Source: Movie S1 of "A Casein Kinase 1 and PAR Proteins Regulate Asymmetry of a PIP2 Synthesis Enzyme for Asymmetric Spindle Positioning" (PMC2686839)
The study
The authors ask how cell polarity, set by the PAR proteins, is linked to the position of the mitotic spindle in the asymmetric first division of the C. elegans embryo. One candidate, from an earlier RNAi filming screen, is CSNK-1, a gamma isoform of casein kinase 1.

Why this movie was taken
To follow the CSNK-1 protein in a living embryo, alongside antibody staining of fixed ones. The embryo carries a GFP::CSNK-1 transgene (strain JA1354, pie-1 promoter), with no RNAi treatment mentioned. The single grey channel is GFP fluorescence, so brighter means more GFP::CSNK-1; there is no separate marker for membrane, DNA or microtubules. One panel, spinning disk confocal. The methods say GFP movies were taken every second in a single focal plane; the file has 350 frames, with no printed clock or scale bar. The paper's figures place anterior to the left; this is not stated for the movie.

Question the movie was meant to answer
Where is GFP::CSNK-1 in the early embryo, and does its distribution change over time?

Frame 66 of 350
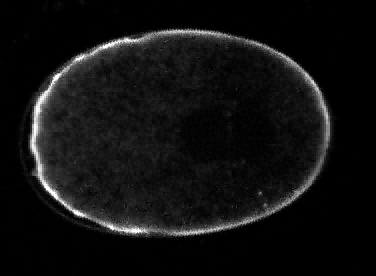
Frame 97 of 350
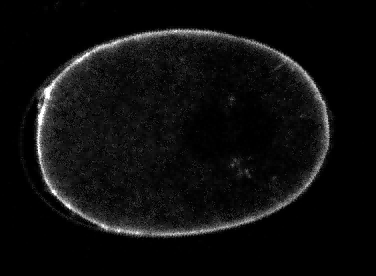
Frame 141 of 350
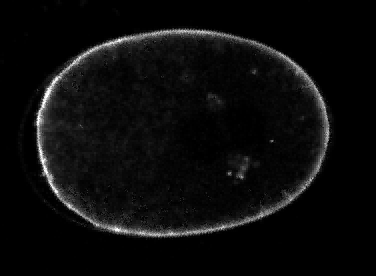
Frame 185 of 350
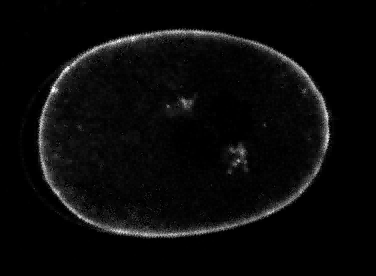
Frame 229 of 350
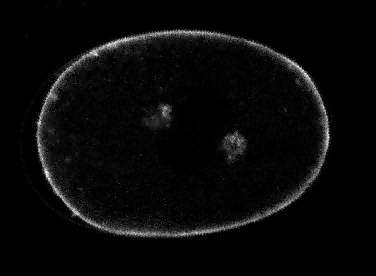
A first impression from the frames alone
Anterior enrichment drops quickly as nuclear rotation gets going, before any spindle pulling at anaphase. Seen: the anterior:posterior cortical ratio falls from about 1.4 to about 1.1 within some 25 frames while the posterior hardly dims, then approaches 1 by frame 317. Uniform bleaching cannot produce this. Known: PAR domains persist through the first division and posterior-directed spindle pulling comes in anaphase. Inference: the CSNK-1 bias is not a simple readout of PAR domains. It may be a transient tied to contractility, membrane folding or a cell-cycle switch, so any control of spindle forces would have to be early or act through a longer-lived downstream asymmetry.

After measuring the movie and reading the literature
Front-end CSNK-1 excess fades before the spindle forms
In the one worm embryo filmed, the extra CSNK-1 signal along the front edge fades away, with a last quick step as the nuclei begin to rotate; the cause is untested here, but loss of the membrane protrusions that crowd that end, described in later work, is the leading candidate.

One embryo, one plane, one channel: what causes the change cannot be settled here. There is no membrane marker, z-stack or second embryo.

What is seen is solid. After the pronuclei meet, the anterior edge carries more GFP::CSNK-1 than the posterior, and this excess disappears. Peak A/P ratio falls from 1.51 (frames 145-156) to 1.11 (169-180), integrated ratio from 1.31 to 1.04, while integrated posterior signal stays at 744-750. Of all 27-frame windows the steepest starts at frame 147, with a log change of -0.19 against -0.12 at best elsewhere, and the loss is centred on the A-P axis. The centrosome pair is then turning from about 69 to 47 degrees, and the movie ends before anaphase.

Two qualifications. The quick step is only about a third to two-fifths of a decline that starts near frame 40, and the ratio is near 1 by about frame 175, with a small rebound near 210. In the dimmer quarter of anterior rays the step is about half as large and slower, so part of its abruptness could be a bright patch leaving the plane.

Bleaching, saturation and compression do not explain it. The outline is fixed and the edge does not clearly widen, but rolling is not excluded.

The leading explanation is loss of extra membrane. Fine protrusions stand out from the anterior cortex at frames 100-150 and are mostly gone by 160, and a protrusion index more than halves. A 2019 study places CSNK-1 on anterior structures that it shows to be filopodia, largely absent in maintenance phase, and explains their local brightness by membrane topology. My own tests do not strengthen the link: rays with more protrusion lost no more signal (16 rays), detrended traces do not correlate, and protrusions fall some 20 frames before the step. I therefore put it at 0.5, with true loss of protein per membrane area at 0.27 and focal or cortical movement at 0.18.

The first reader's inference is partly supported: the bias is transient in this embryo and may be tied to membrane shape. That it is no readout of PAR domains is untested, since no PAR protein is imaged; the source paper finds the early enrichment reduced or absent without PAR-2 or PAR-3.

The source paper shows the enrichment at one stage and a model without a time axis, and its csnk-1(RNAi) effect on GPR-1/2 is already present at pronuclear meeting, which allows early action. What remains new is the timing and size of CSNK-1's loss of asymmetry, in one embryo.

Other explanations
1. Real loss of CSNK-1 per membrane area at the anterior (turnover, internalisation or cell-cycle switch). For: loss is broad and not tied to protruding rays; puncta leave the cortex and collect at the asters. Against: no membrane reference; internal puncta near the posterior cortex are already plain at frames 50-130, while the posterior cortex hardly dims in the step, so visible uptake does not by itself give anterior-only loss (puncta were not counted). About 0.27.
2. Focal drift, rolling or cortical rotation moving a bright anterior patch out of plane. For: one plane, one embryo; strongest in one 30-deg sector; ratio rebounds near 210; the lower quartile of rays falls more slowly. Against: outline fixed, no clear widening, step survives trimming of the brightest quarter, loss centred on the A-P axis. About 0.18, mainly for the abruptness.
3. Bleaching, clipping, saturation, codec. For: strong fading and black-level clipping; an additive floor could draw a ratio slowly towards 1. Against: posterior flat while anterior falls 23%; a fixed black-level subtraction would raise, not lower, the ratio; early saturation underestimates the early ratio; no jump at refreshes. About 0.05.
Persistent readout of PAR domains: the CSNK-1 trace does not look like one, but no PAR protein is imaged.

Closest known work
Nearest: PMC6679585 (J Cell Sci 2019), opened, main text only. Same: CSNK-1, RHO-1, CDC-42 and a PIP2 probe label the same anterior structures, which vary with the cell cycle, are filopodia, and are largely absent from maintenance phase until cytokinesis; membrane topology explains their local signal; only CDC-42 showed pronounced cross-section polarity and kept it. Differs: its text gives no frame-by-frame CSNK-1 A/P ratio and names PIP2 and RHO-1, not CSNK-1, as lacking overall asymmetry; its Fig. S4 was not seen and may include CSNK-1.
PMC5563072 (Dev Cell 2017), opened at search passages: membrane markers are brighter in anterior folds and protrusions; PAR-6/PKC-3 clusters become less prominent and a diffuse pool dominates in maintenance phase. No CSNK-1 found in those passages.
PMC2686839 (source), opened: the enrichment, not its loss.
PMC2719978: not in the open collection.
Left as new: only the timing and size of CSNK-1's loss of asymmetry, in one embryo.

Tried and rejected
First pass used a wrong embryo centre (sheet header offset y), so its numbers are not used; redone in a check. Cortical roughness and frame-to-frame change did not track the loss. Against my leading explanation: detrended correlation r = -0.02, no per-ray link between protrusion and loss, n = 16 rays, and a lead of about 20 frames. The rank correlation of 0.84 is shared decline and is not used as support. Bleaching, saturation and codec refresh do not give the step. The movie ends before anaphase, so later behaviour is untested.

